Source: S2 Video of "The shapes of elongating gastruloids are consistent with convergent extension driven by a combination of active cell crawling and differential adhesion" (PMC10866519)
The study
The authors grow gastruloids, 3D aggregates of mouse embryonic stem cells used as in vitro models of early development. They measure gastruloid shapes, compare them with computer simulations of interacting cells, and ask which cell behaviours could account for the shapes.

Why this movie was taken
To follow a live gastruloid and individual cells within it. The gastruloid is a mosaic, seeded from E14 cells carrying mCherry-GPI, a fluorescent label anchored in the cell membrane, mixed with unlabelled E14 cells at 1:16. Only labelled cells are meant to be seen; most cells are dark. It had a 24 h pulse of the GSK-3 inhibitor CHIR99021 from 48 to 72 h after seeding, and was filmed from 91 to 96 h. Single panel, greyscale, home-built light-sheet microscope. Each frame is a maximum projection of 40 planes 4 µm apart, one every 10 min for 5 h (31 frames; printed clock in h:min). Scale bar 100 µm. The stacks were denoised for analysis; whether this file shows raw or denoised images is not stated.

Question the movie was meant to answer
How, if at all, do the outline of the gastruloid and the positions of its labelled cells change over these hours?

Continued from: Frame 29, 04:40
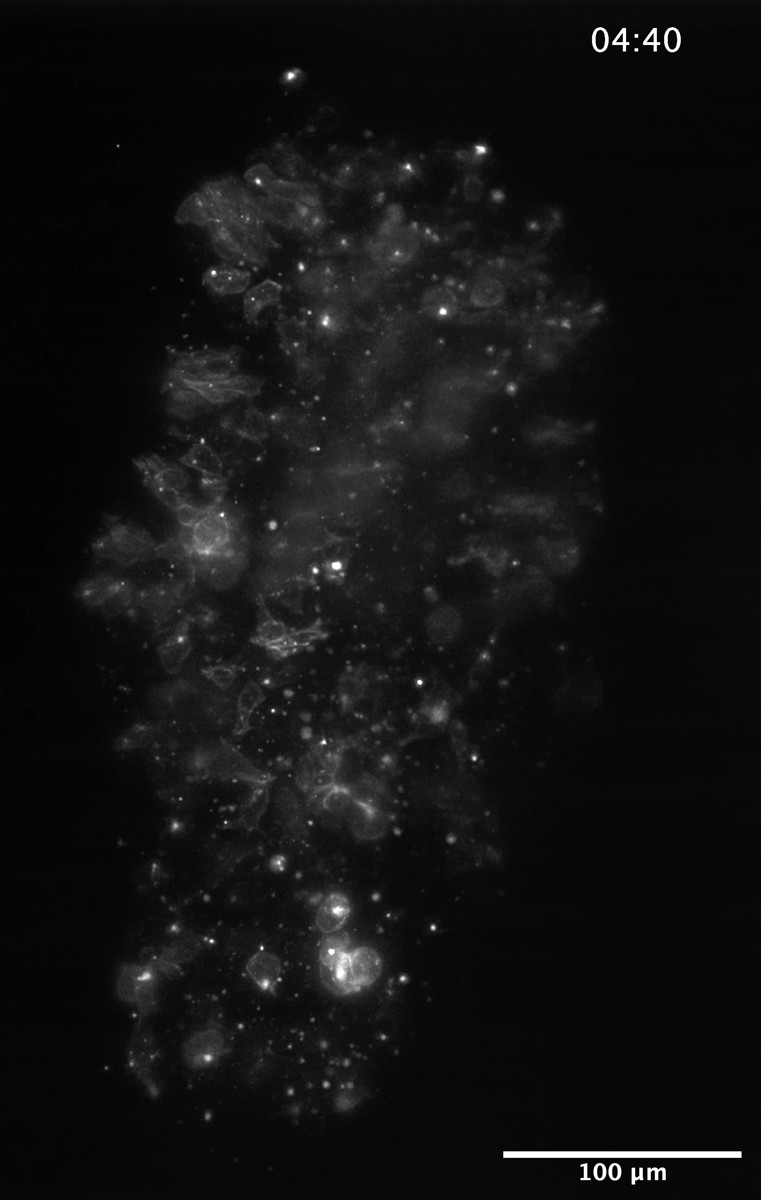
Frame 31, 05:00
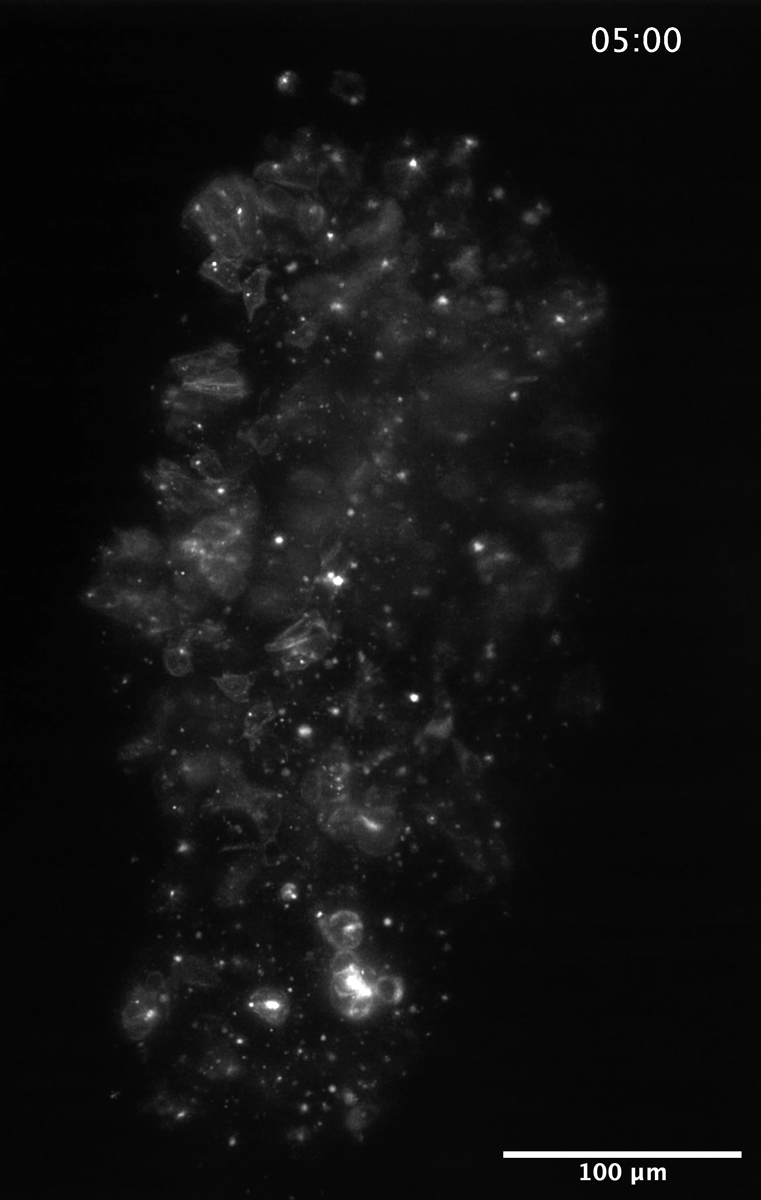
The gastruloid ends the movie still lengthening on its tip side. The cluster moves about 9 µm tipward in 20 minutes, the tip about 9 µm and the cluster's neighbour about 13 µm. The cells behind the cluster that share the bright curved contact move only about 7 µm, while the spiky mid-body cell moves about 3 µm and the rounded end hardly at all. The neighbour again outpaces the cluster, so cells slip relative to each other within the stretch.

The spiky cell compacts and turns obliquely, so its crosswise protrusions were transient; this gives little support for sustained mediolateral intercalation. The curved part of the bright contact fades while its short patch, about 9 µm long, persists, so the contact is only partly renewed. In the cluster, a small rounded cell shifts to the side while the internal membrane signal intensifies. The neighbour's own bright patch, until now at its tipward edge, lies over its centre, most simply because the cell has rolled; no labelled partner is resolved.

At the rounded end, a second body, ring-shaped and about 13 µm wide, stands clear of the surface, probably another shed cell or fragment. Over five hours, the aggregate lengthens by roughly a third while remaining coherent. Local reshaping accompanies this, but growth, rearrangement and tilt cannot be separated here.

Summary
A gastruloid is a cohesive mass of mouse ES cells that, in other work, lengthens along one axis after a Wnt pulse. Here it is already asymmetric at 00:00, about 310 µm long, with a rounded body tapering to a blunt tip. It then lengthens to about 375 µm by 02:50 and 420 µm by 05:00, while its greatest width, near 225 µm, falls by only about 5–10% and the tip broadens. Both ends move apart. Extension shifts from the tip side (00:50), to the rounded end (02:10–03:30), and back to the tip side (04:40–05:00).

Inside, cells reshape within tens of minutes, extending and retracting processes and changing contacts, as motile, adhesive cells would. A brightly labelled cluster near the tip stays together for five hours but rolls, repacks and finally loosens into a chain. One body cell rounds at 02:40–02:50 and divides by 03:00; a flank cell that rounds at 04:10 probably divides by 04:30. Two compact bodies, probably dying cells or fragments, leave the rounded end. Some rotation and bending of the whole aggregate accompany the lengthening.

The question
The movie answers the outline part clearly and the cell-position part partly. The outline lengthens by about a third and changes from egg-shaped to a longer, blunter form: 40 µm from the tip it widens from about 95 to 125 µm. In the paper's companion simulation, by contrast, the aggregate narrows clearly and its ends taper. Labelled cells at the two ends separate: the cluster moves about 85 µm tipward and the fan-shaped cell about 60 µm the other way, while mid-body cells shift little. Cells also slip locally, as when the cluster's neighbour outpaces it. The movie does not show the cause. Projected area rises about 23–29%; if depth shrank as width did, volume would rise only 10–20%, so reshaping probably adds to growth. In other work, growth-arrested gastruloids still elongate (PMC13756060). Dark neighbours hide intercalation and the projection hides thickness, so growth, convergence in depth and out-of-plane tilt cannot be separated.

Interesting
1. Cells along the centre of the tip half advance about 20–25 µm further tipward over five hours than cells at both flanks. This resembles the flow reported in other gastruloids, where E-cadherin islands move tipward while the periphery moves back (PMC9033300, grown with added FGF and Activin). The interior stretches on both sides of mid-body (mid-body to cluster, about 65 to 140 µm; fan-shaped cell to mid-body, about 120 to 195 µm), whereas the two end caps lengthen least and the tip widens. The tip may therefore be pushed from behind. Confident of the difference in the projection, less so of its cause, since out-of-plane pitching could carry near-side cells past the edges. Test by 3D nuclear tracking and strain maps, and by ablating the tip.

2. The cluster keeps intense internal membrane signal and stays cohesive while moving tipward, as E-cadherin islands do elsewhere (PMC9033300). Its neighbour carries a bright patch too, first at its edge and by 05:00 over its centre. These could mark apical-like surfaces, a small lumen or internalised membrane, perhaps in an epithelial, endoderm-like island. The signal is clear; its meaning is a guess. Test with E-cadherin, ZO-1, podocalyxin, SOX17 and endosome markers.

3. After the division, the daughters lie roughly end to end along the axis, about 35 µm apart within 30 minutes, and stay joined by a thin strand for about an hour. Oriented division plus crawling might add length, but in gastruloid streams on laminin, divisions in the stalk lie mostly across the axis (PMC13752376). Confident of the division, not its role. Test by measuring many division angles and briefly blocking mitosis.

